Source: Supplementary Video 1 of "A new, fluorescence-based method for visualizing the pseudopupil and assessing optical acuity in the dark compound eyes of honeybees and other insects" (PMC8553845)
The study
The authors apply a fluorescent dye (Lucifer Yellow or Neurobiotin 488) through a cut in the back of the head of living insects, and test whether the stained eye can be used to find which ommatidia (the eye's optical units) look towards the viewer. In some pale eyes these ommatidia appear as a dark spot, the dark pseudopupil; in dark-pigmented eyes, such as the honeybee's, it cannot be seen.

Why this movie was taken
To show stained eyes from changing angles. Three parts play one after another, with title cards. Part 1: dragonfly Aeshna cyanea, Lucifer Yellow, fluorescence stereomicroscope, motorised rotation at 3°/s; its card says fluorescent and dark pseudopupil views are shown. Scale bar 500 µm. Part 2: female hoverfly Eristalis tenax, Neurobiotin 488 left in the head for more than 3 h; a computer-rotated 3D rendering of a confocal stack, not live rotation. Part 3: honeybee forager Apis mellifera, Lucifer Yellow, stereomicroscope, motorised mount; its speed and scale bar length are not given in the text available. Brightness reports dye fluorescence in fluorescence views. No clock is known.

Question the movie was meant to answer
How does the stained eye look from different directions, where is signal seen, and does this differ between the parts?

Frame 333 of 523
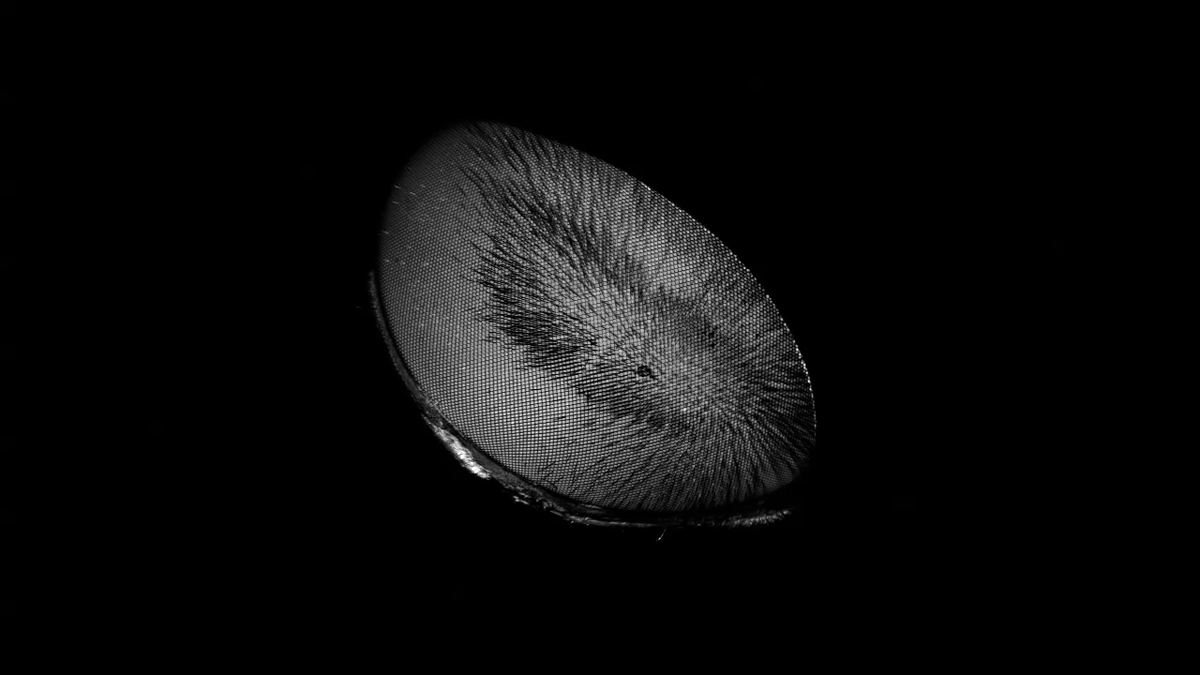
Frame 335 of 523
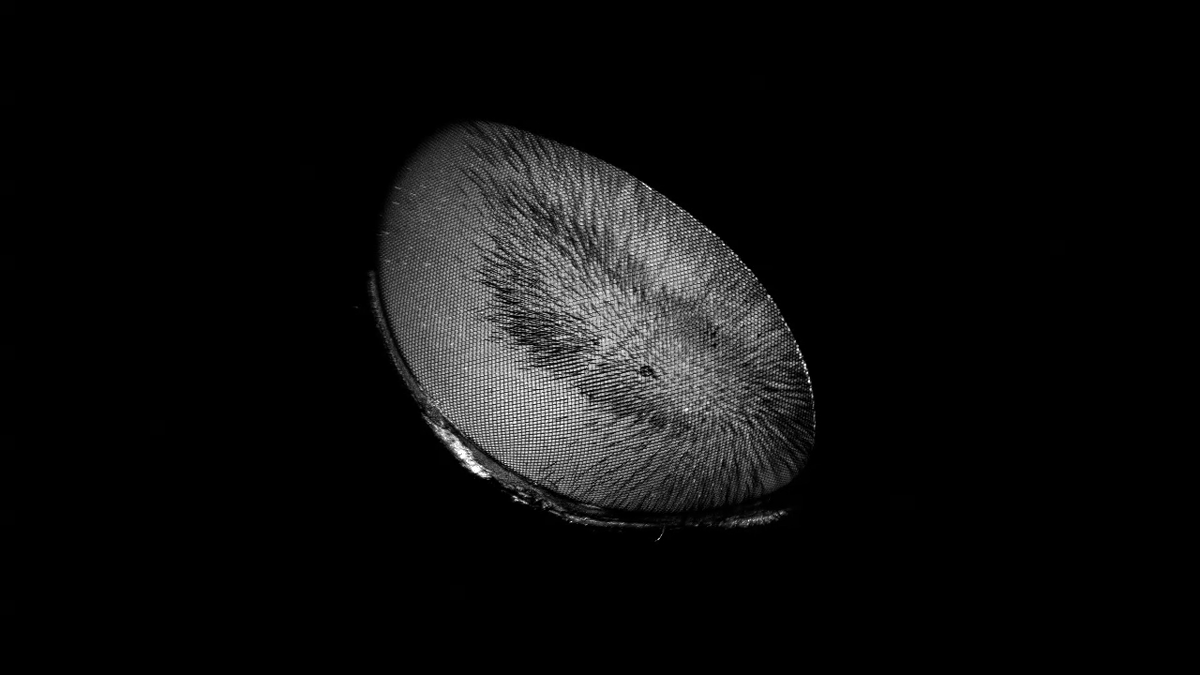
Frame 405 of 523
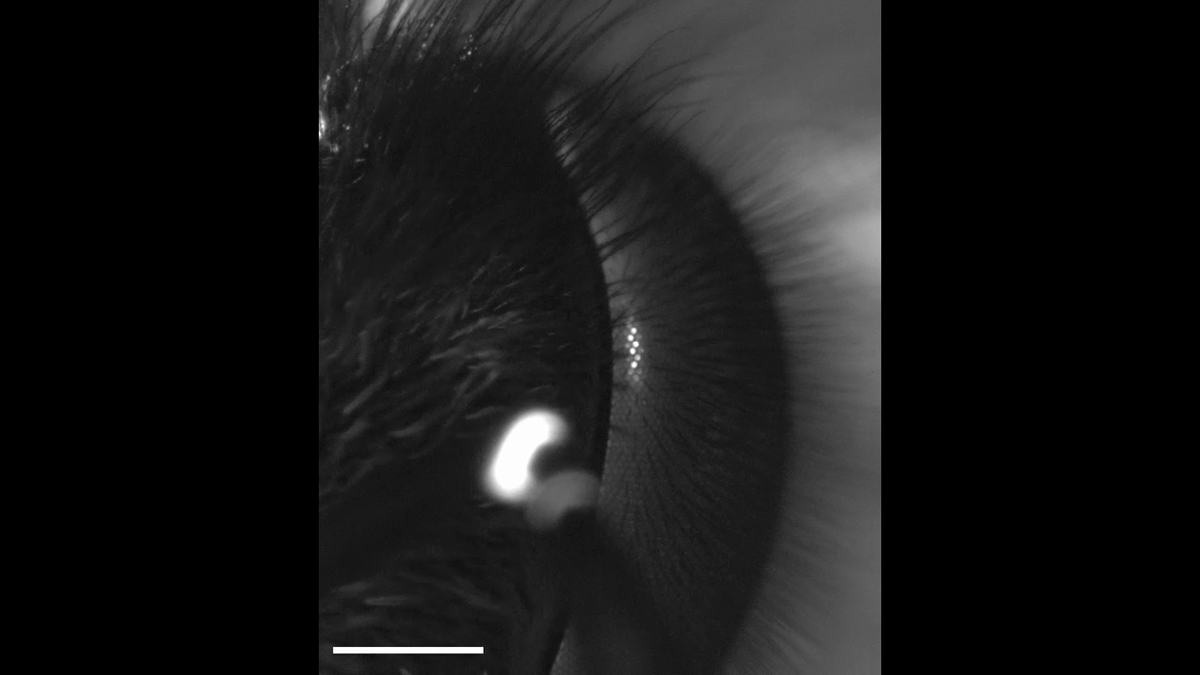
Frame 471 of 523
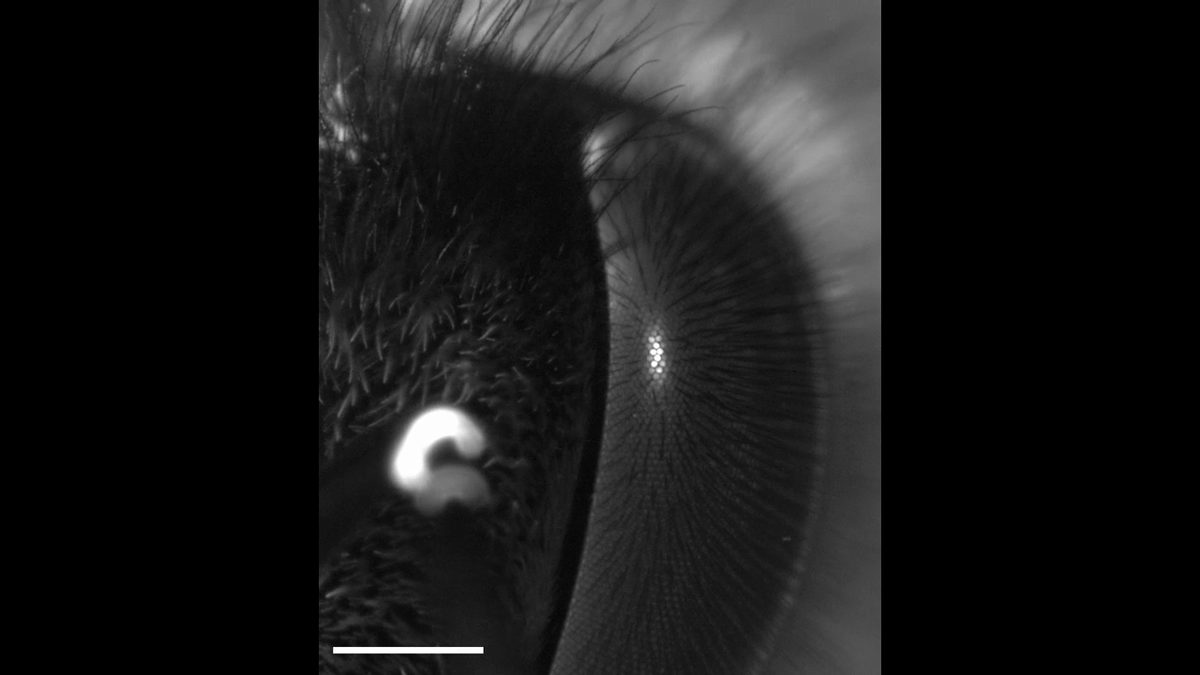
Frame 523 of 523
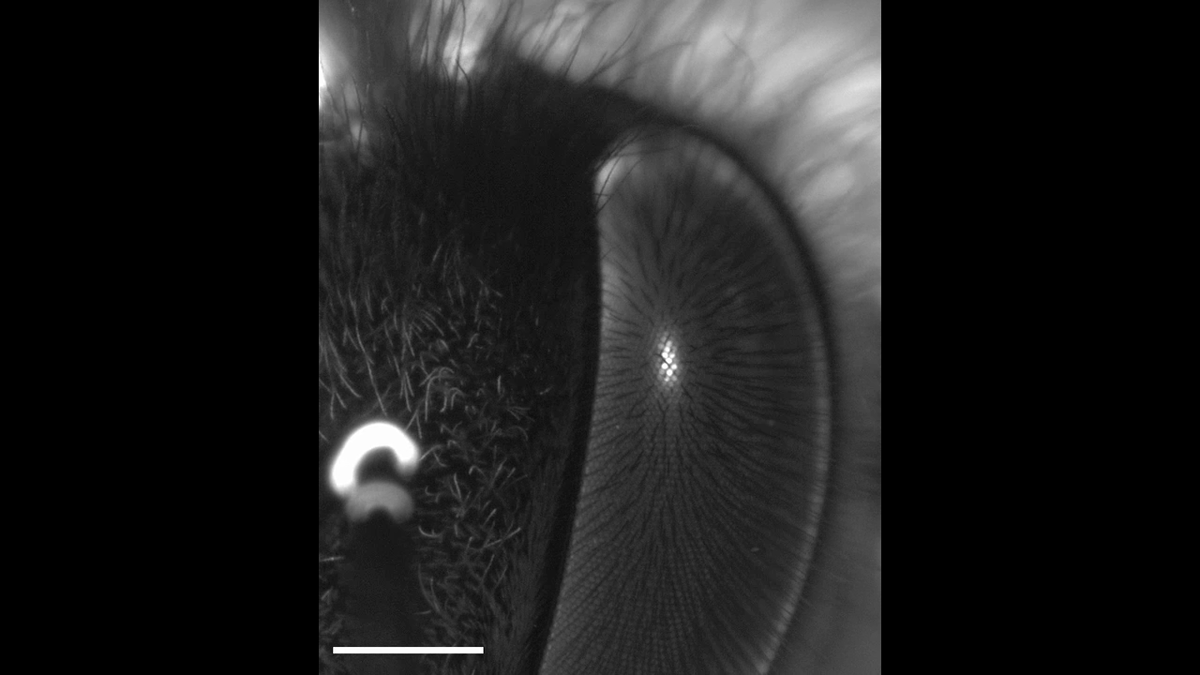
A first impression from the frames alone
Fixed diffuse glow at the dorsal corner of the bee eye, possibly the dorsal rim area emitting over a wide angle. The frames show a second bright eye region that the notes do not discuss. A pale, diffuse patch at the dorsomedial tip stays at the same anatomical place while the confined cluster slips between facets, and it becomes broader and clearer as the head turns. It is known that the dorsal rim ommatidia of honeybees serve polarised-light vision and have light-scattering pore canals in their corneas, which widen their visual fields. By inference, dye emission guided out through such lenses would be scattered over many directions, giving a tissue-fixed glow that does not travel. The same stain could then report both narrow-field and wide-field ommatidia. Out-of-focus background light, thin marginal cuticle or surface reflection are real alternatives.

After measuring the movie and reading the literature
Persistent glow at the bee eye's upper corner
In one dye-stained honeybee, a blurred bright patch stayed in the upper inner corner of the eye through a turn of about 30 degrees, but ordinary eye edge stayed pale too, so the movie cannot show that the sky-polarisation facets thought to lie there make the glow.

First, what cannot be decided. Linking this glow to the dorsal rim area needs an unstained bee in the same filter, a focused view of the tip, and facets identified as rim facets. None exists in this paper's material. The one control that could be run came out against the claim: ordinary inner margin stays pale through the turn as well, above its half height in 99% of 112 frames. Everything below rests on one eye of one bee in one clip.

A stained honeybee eye is expected to show a small cluster of bright facets whose light guides point at the viewer and which slides over the eye as the head turns. A second signal is really there: a blurred patch at the upper inner tip, inside the eye outline. It was more than twice as bright as the mid-eye in 116 of 116 frames. Its peak rises from about 60 to 150 grey levels with a dip near frame 498, unsaturated, and it measures about 120 x 59 um.

"Fixed" is only roughly right. The patch holds its place for frames 448-490, then its centre moves about 10-15 px, roughly two facets, as one lobe fades and another brightens. Crossing hairs and depth changes may explain part. The cluster slips about 50 px relative to nearby facets. Early growth is partly hair clearing away.

For the dorsal rim speak its place, its width of a few facets, and its persistence over about 23 degrees against about 7 degrees for a main-retina facet (inference). In bumblebees this region looks grey, and honeybee rim cells have wider fields, with corneal scattering proposed but not directly shown. Against it speak the persistent margin, the pale limb, the unresolved facets, the small area, and the fact that a 7-degree field is well short of 23. The authors state that dye spreads in the haemolymph and lights other structures, so a thin or cloudy rim leaking diffuse light is more likely. The corner is still brighter than the margin and does not vary with it, so something local remains unexplained. Background light is unlikely.

The source paper prints the patch unmarked in Fig. 5c,d; I found no comment in text or legends. Anthophora shows no such corner patch. The nearest paper opened describes a grey bumblebee dorsal rim in white light. What is left as new is a persistent corner glow in one stained honeybee, with its source untested.

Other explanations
(1) Dorsal rim ommatidia emitting over a wide angle through scattering corneas, about 0.22. For: place, a width of a few facets, and persistence over about 23 degrees, whereas a main-retina facet is bright for about 7 degrees (inference: cluster width 15-18 px, slip about 50 px in 83 frames). Bumblebee dorsal rim looks grey in white light. Against: non-rim margin persists too; no facets seen; about 15 facets' area although the dorsal rim holds far more (established knowledge); bright site shifts; honeybee rim field of 7.2 degrees against 3.5 does not by itself give 23 degrees.
(2) Scattered excitation light or autofluorescence of the rim without dye, about 0.13. For: the rim is pale without stain in bumblebees. Untested: no unstained fluorescence image.
(3) Stray light from the bright background, about 0.06. For: both rise over the clip (rho 0.86-0.88). Against: 10-frame differences give -0.26 and -0.06, and in frames 480-498 background rises 128 to 158 while the patch falls 136 to 109, though hairs cross then.
(4) A second directional cluster, out of focus on the strongly curved tip, about 0.04. For: bright site moves within the corner. Against: stays in one small region throughout.

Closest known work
Nearest: PMC10455470 (passages opened): the bumblebee dorsal rim is a lighter grey region in a black eye under white light and can be measured in photographs. Same: pale dorsal region in a dark bee eye. Left as new: appearance in a dye-stained honeybee in fluorescence, and persistence through rotation; not shown to be the same region.
PMC12405941 (passages opened): honeybee dorsal rim fields are wider; pore-canal scattering proposed, not directly shown; receptor coupling is another cause. Electrophysiology, no images of glow.
PMC8553845 (source, opened): prints the patch without discussing it.
PMC4667876 (passages opened): tracer put into the honeybee dorsal rim to trace pathways; no corneal glow in the passages read.
PMC9992655 (passages opened): eye optics, not this.
Meyer and Labhart 1981 (pore canals): seen only as a citation, not opened.

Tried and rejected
Strict fixity: not upheld. Persistence as a mark of the dorsal rim: not specific, the margin does the same. Background leak as main cause: detrended correlation not positive. Saturation: excluded in sampled frames. Head cuticle: adjoining head is dark and the patch lies inside the eye outline. Resolving facets in the patch: failed, out of focus. Margin-traced kymograph jumped between edges at the corner and was not used there; boxed lobe measurement drifted off the patch and was dropped.

